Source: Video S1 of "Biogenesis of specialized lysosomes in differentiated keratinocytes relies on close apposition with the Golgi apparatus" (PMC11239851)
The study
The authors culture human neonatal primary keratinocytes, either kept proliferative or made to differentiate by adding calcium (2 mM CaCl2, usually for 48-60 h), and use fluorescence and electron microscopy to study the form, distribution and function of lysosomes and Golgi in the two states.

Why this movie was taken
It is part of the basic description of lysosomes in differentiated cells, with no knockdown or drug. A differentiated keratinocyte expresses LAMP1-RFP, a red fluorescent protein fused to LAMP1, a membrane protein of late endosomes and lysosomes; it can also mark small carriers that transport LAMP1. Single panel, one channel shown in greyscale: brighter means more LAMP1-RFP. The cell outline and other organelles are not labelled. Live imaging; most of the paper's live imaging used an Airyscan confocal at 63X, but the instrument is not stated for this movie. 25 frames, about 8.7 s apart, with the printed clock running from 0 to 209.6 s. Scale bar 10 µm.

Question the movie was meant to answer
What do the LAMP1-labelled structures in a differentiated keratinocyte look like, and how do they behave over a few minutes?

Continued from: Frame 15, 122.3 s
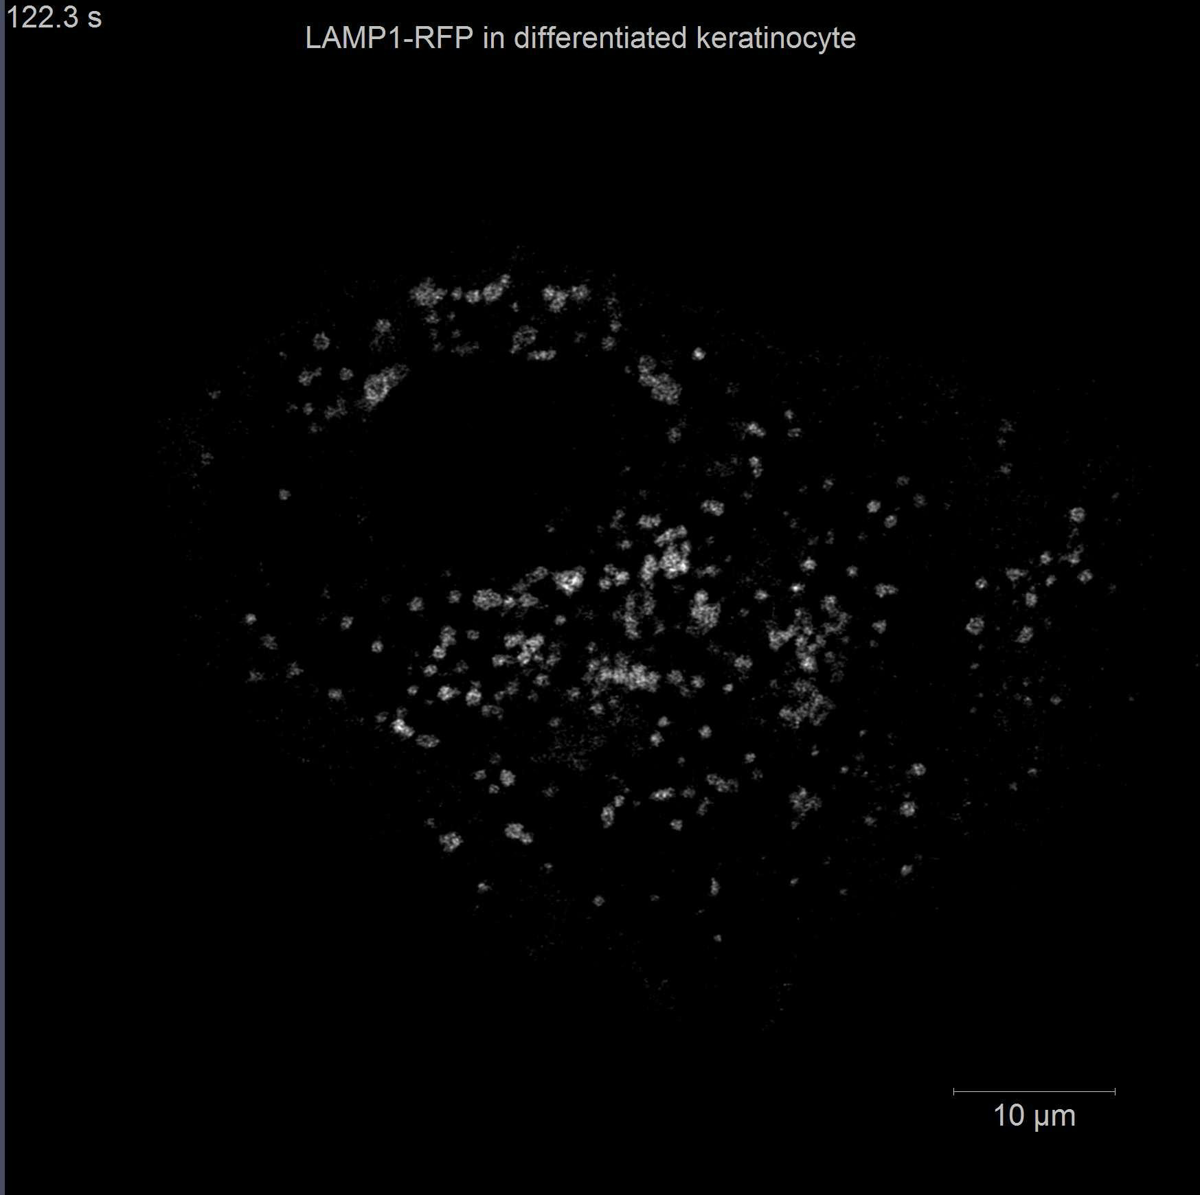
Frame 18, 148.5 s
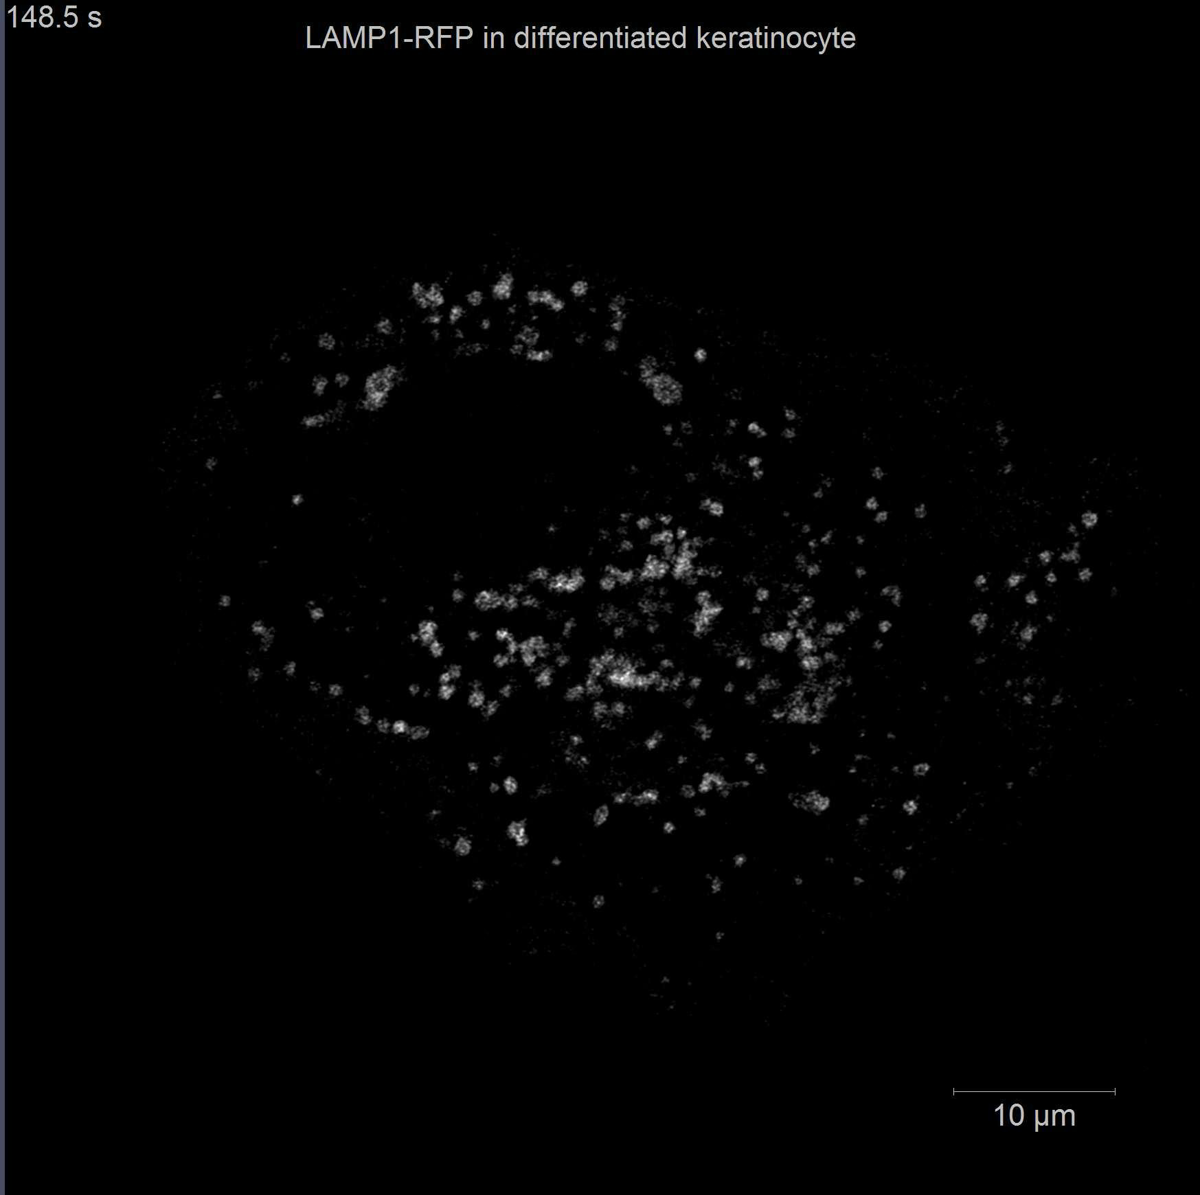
The keratinocyte keeps its lysosome layout while both gathering and dispersal continue within it. Deep to the nucleus, the row of LAMP1 puncta tightens into a bright, lumpy clump by 139.7 s, then opens into an arch. Another loose group nearby gathers and starts to separate over the same period, so brighter clumping again need not mean fusion. A short column of puncta standing between the central clump and the nucleus fades to a dim haze, through dispersal or loss of focus, while the compact clump beside it persists.

The detached punctum rejoins the capped chain, which becomes a row of about four puncta 3–4 µm long, supporting lysosomes that share a microtubule.

Near the cell edge, one punctum steps outward about 1.5 µm over the last 17 s, plausibly net kinesin transport slowed by pauses or tethering. The lone punctum that had returned to its flank of the nucleus drifts almost 1 µm back toward the nucleus, as expected from bidirectional dynein–kinesin transport or movement of its attachment. The large perinuclear organelles and the far peripheral group remain almost fixed.

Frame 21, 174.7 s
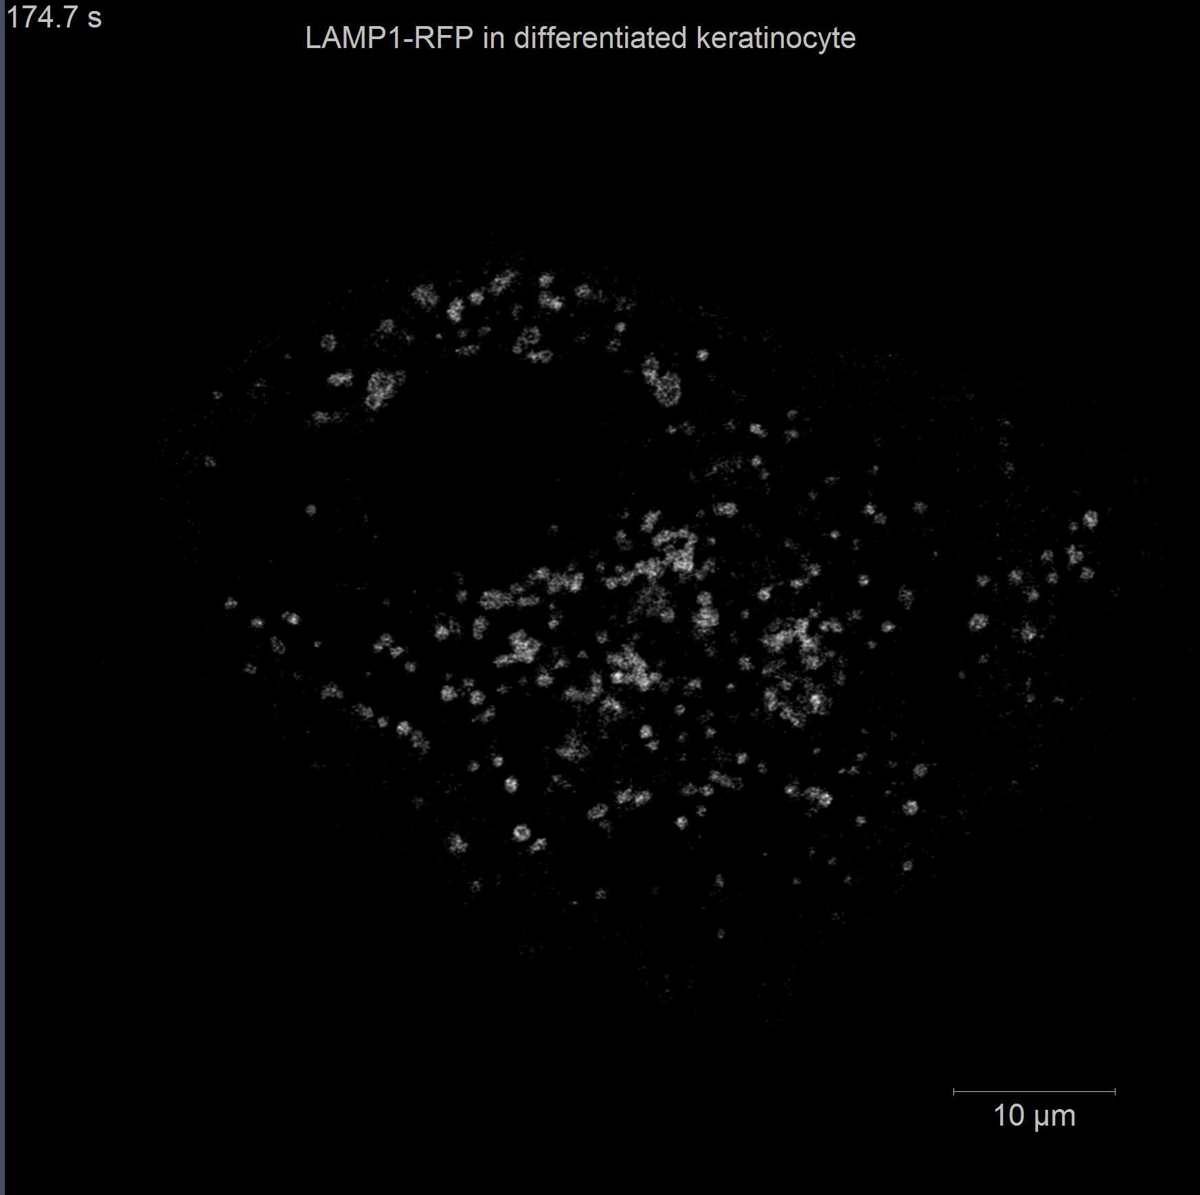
The keratinocyte keeps pulling lysosomes together in one place while loosening them in another, so its overall layout still holds. Between the nucleus and the central clump, loose LAMP1 puncta gather within about 9 s and remain a lumpy group to 174.7 s. Meanwhile the compact cluster against the nucleus opens into a looped string of puncta. The deep diffuse patch again resolves into puncta around dimmer gaps, further supporting packed small lysosomes or carriers.

In the outer cytoplasm, an elongated bright body becomes a rimmed lysosome about 1 µm across, with a smaller punctum about 1 µm away. Two touching organelles separating or turning is likeliest; fission remains possible. Conversely, two puncta beside the large rimmed organelle meet and stay in contact for about 17 s, consistent with tethering or docking, but without proof of fusion.

The lone punctum across the nucleus creeps another 1 µm inward, slow enough for drift of its attachment rather than a dynein run. The large perinuclear organelles and far peripheral group stay nearly fixed.

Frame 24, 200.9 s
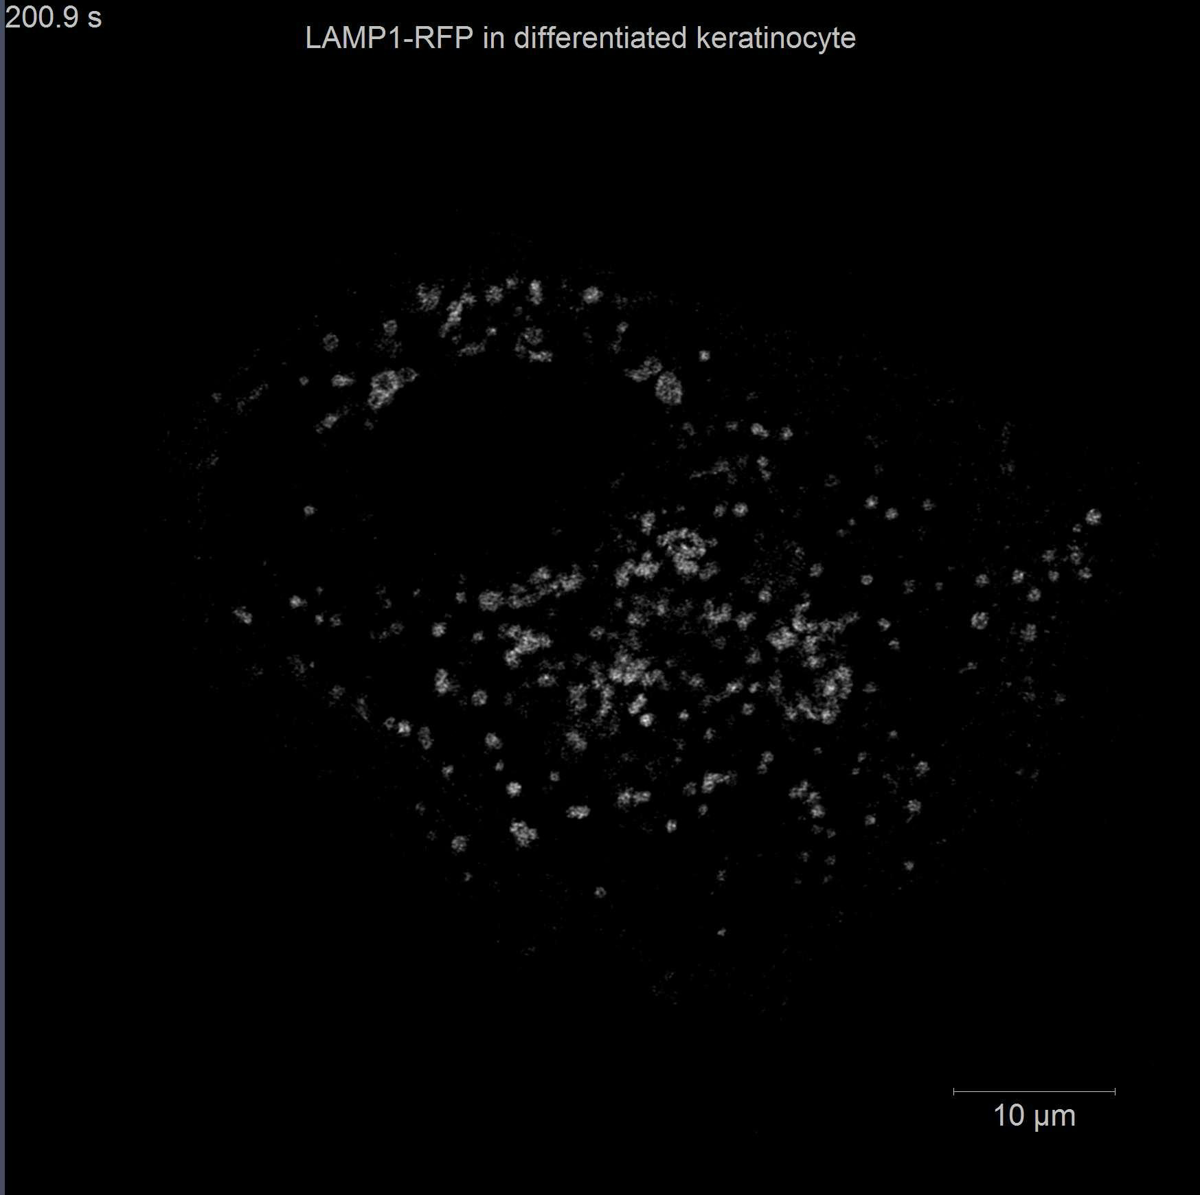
The keratinocyte keeps reorganising lysosome clusters without net inward or outward redistribution. The group that gathered between the nucleus and central clump disperses into separate puncta within about 9 s, again showing reversible association. Against the nucleus, the looped cluster rounds into a lumpy ring about 3 µm across with a dark centre. Several lysosomes around an unlabelled object, perhaps a vacuole, would explain it, but one enlarged LAMP1-bearing organelle is also possible.

The central clump loosens, and a fainter ring of puncta appears beside it by 200.9 s. Farther out, the deep patch becomes an upper group and a lower arc, consistent with packed small organelles.

In the outer cytoplasm, the rimmed lysosome and its small neighbour end as one lumpy cluster, making my suggested fission less likely than changing contact. The two puncta that had met beside the large rimmed organelle stand apart at 183.4 s and are together again at 192.1 s, so they had probably docked without fusing. The mottled organelle's two small neighbours part from it within about 9 s, after a long contact: the nearer one swings around its partner and both stay clear, probably pulled or loosely tethered. The lone punctum across the nucleus and the far peripheral group hardly move, so mobility remains strongly local.

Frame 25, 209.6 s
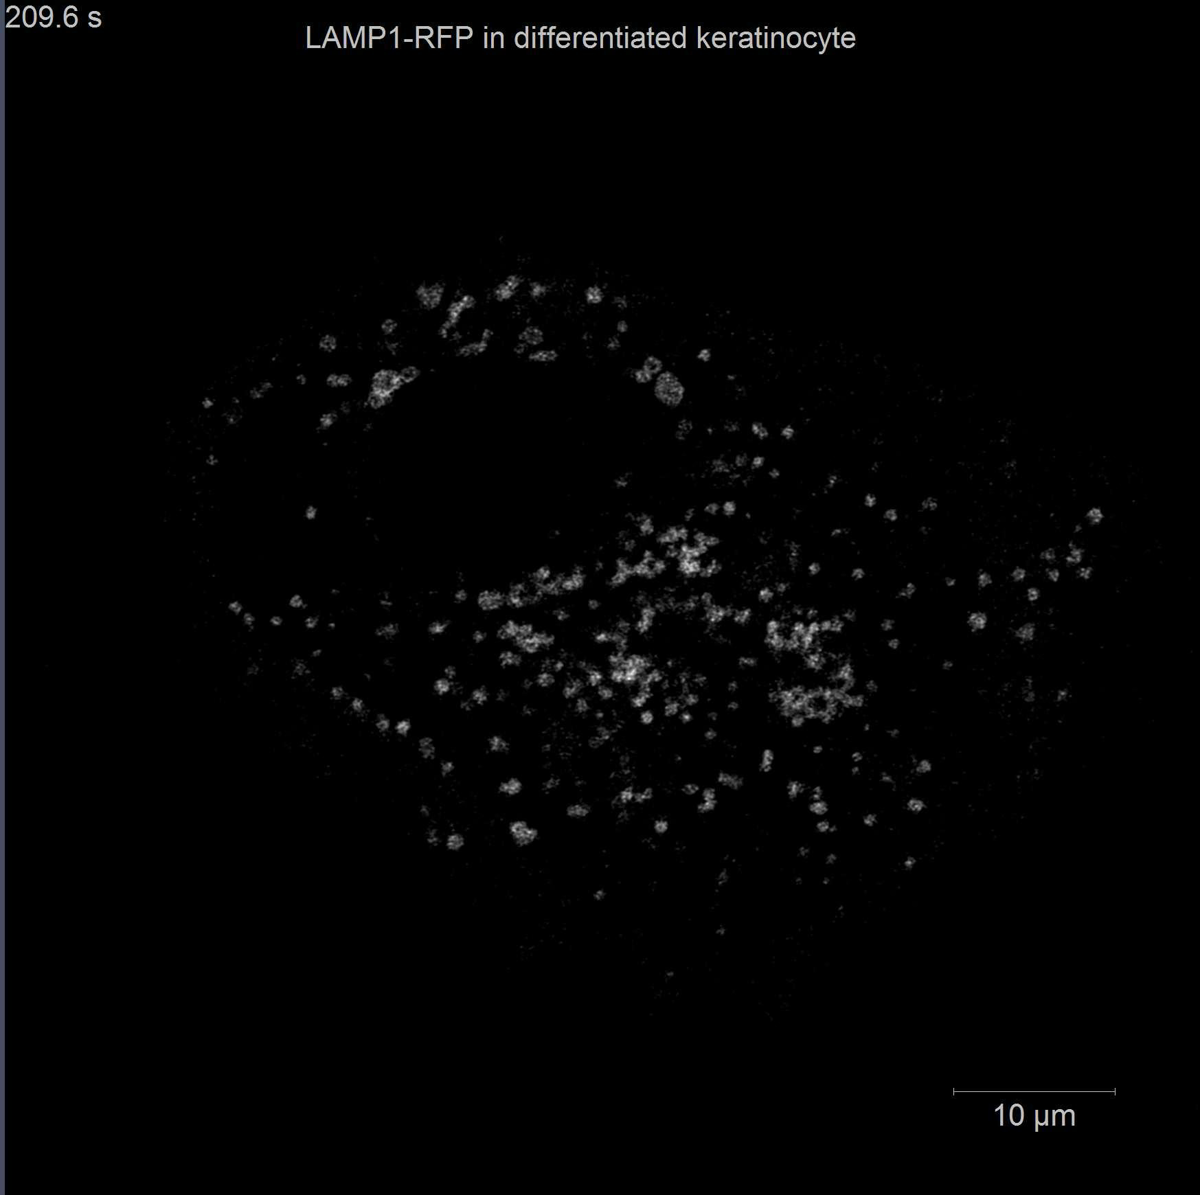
The keratinocyte ends the movie still reshuffling lysosomes within a stable layout. The ring against the nucleus breaks open within about 9 s into irregular lumps that no longer enclose its dark centre. This favours several clustered lysosomes over the single enlarged organelle I had left possible, although a change of focal plane could contribute. The fainter ring beside the central clump likewise opens into scattered puncta, while the lower arc of the deep patch fills into a mesh-like group about 5 µm long, again consistent with packed small organelles.

The mottled organelle's two small neighbours show clearly as adjoining bodies, the outer one rimmed, and still stand apart from it; across the nucleus, the small ring is again distinct while touching the rimmed organelle. Neither set has merged despite repeated contact. The large organelles and the far peripheral group stay nearly fixed.

Over 209.6 s, LAMP1 organelles show local, reversible clustering and contact and occasional short runs, with no clear net redistribution. Motors and tethers probably balance here, but neither is labelled, and fusion or fission remains unproven.

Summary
A differentiated keratinocyte carries LAMP1 on a large, dispersed population of late endosomes, lysosomes and possibly their supply carriers. Over 209.6 s it kept their overall layout while rearranging them locally. Most were puncta of about 1 µm or less, crowded on one side of the presumed nucleus and thinning toward the periphery. About three-quarters of puncta had a counterpart within 0.5 µm one 8.7 s interval later, so most were confined at any moment. Clusters gathered and loosened within one or a few intervals: a clump formed by 43.7 s and was a string by 69.9 s, and a ring against the nucleus at 200.9 s had opened by 209.6 s. Two large bodies stayed at the nuclear edge throughout while small neighbours repeatedly touched and left them, and a far peripheral group hardly moved. A few puncta made short moves; a lone one apparently jumped about 3.3 µm between 87.3 and 96.1 s and had come most of the way back by 122.3 s. In other cells, kinesin and dynein move such organelles and ER contacts restrain them (PMC8316374). They probably do here, but they are unlabelled, and neither fusion nor fission was established.

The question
The movie answers the question partly. It shows form well: mostly small, separate puncta, one large rimmed and one large mottled body 2–3 µm across, smaller rings, lumpy clusters and diffuse patches (0.0, 174.7 and 209.6 s). It also shows behaviour over minutes: reversible clustering (43.7, 69.9, 122.3 and 174.7–209.6 s), intermittent contact between neighbours, occasional short displacements, and nearly fixed perinuclear and peripheral organelles. There was no net redistribution: the mean distance of LAMP1 signal from the nuclear centre stayed at 16–17 µm. It cannot separate lysosomes from late endosomes, LAMP1 carriers or Golgi membrane. The 8.7 s interval makes identities uncertain and hides fast runs, and focus changes can mimic dispersal. One cell without a proliferative comparison cannot show what differentiation changes; in earlier work calcium differentiation dispersed lysosomes and fragmented the Golgi (PMC6425001).

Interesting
1. The central clump and the deep patch persist as places while their members rearrange (0.0–209.6 s). Nearby Golgi elements, a microtubule hub or ER contacts could retain lysosomes there. In the paper's Video S2, another differentiated cell has GRASP65-marked Golgi fragments scattered among mostly distinct LAMP1 puncta, so Golgi neighbours are plausible here. I am fairly sure of the persistence, unsure of the cause. Imaging with Golgi, microtubule and ER markers, then nocodazole, would test it.

2. Along the flank near the cell edge, where a bright body about 2 µm long lay at 43.7 s, a row of about six puncta roughly 8 µm long stands at 209.6 s. A punctum was already at the row's far end at the start, so the row did not come from that body alone: puncta probably joined or lined up along a shared microtubule, and fission is less likely. I am fairly sure of the row, not of its origin. Faster volumetric imaging with labelled microtubules, or photoactivated LAMP1, could tell.

3. The large nuclear-edge organelles stay put while smaller neighbours move and touch them repeatedly without visible merger. In other cells, swelling lysosomes slowed their diffusion but not their active transport (PMC3908945), so size alone may not hold these; tethering or dynein could. I am confident of the contrast, but not the mechanism. Tracking mobility against size, with dextran, pH and nuclear-envelope labels, would help.

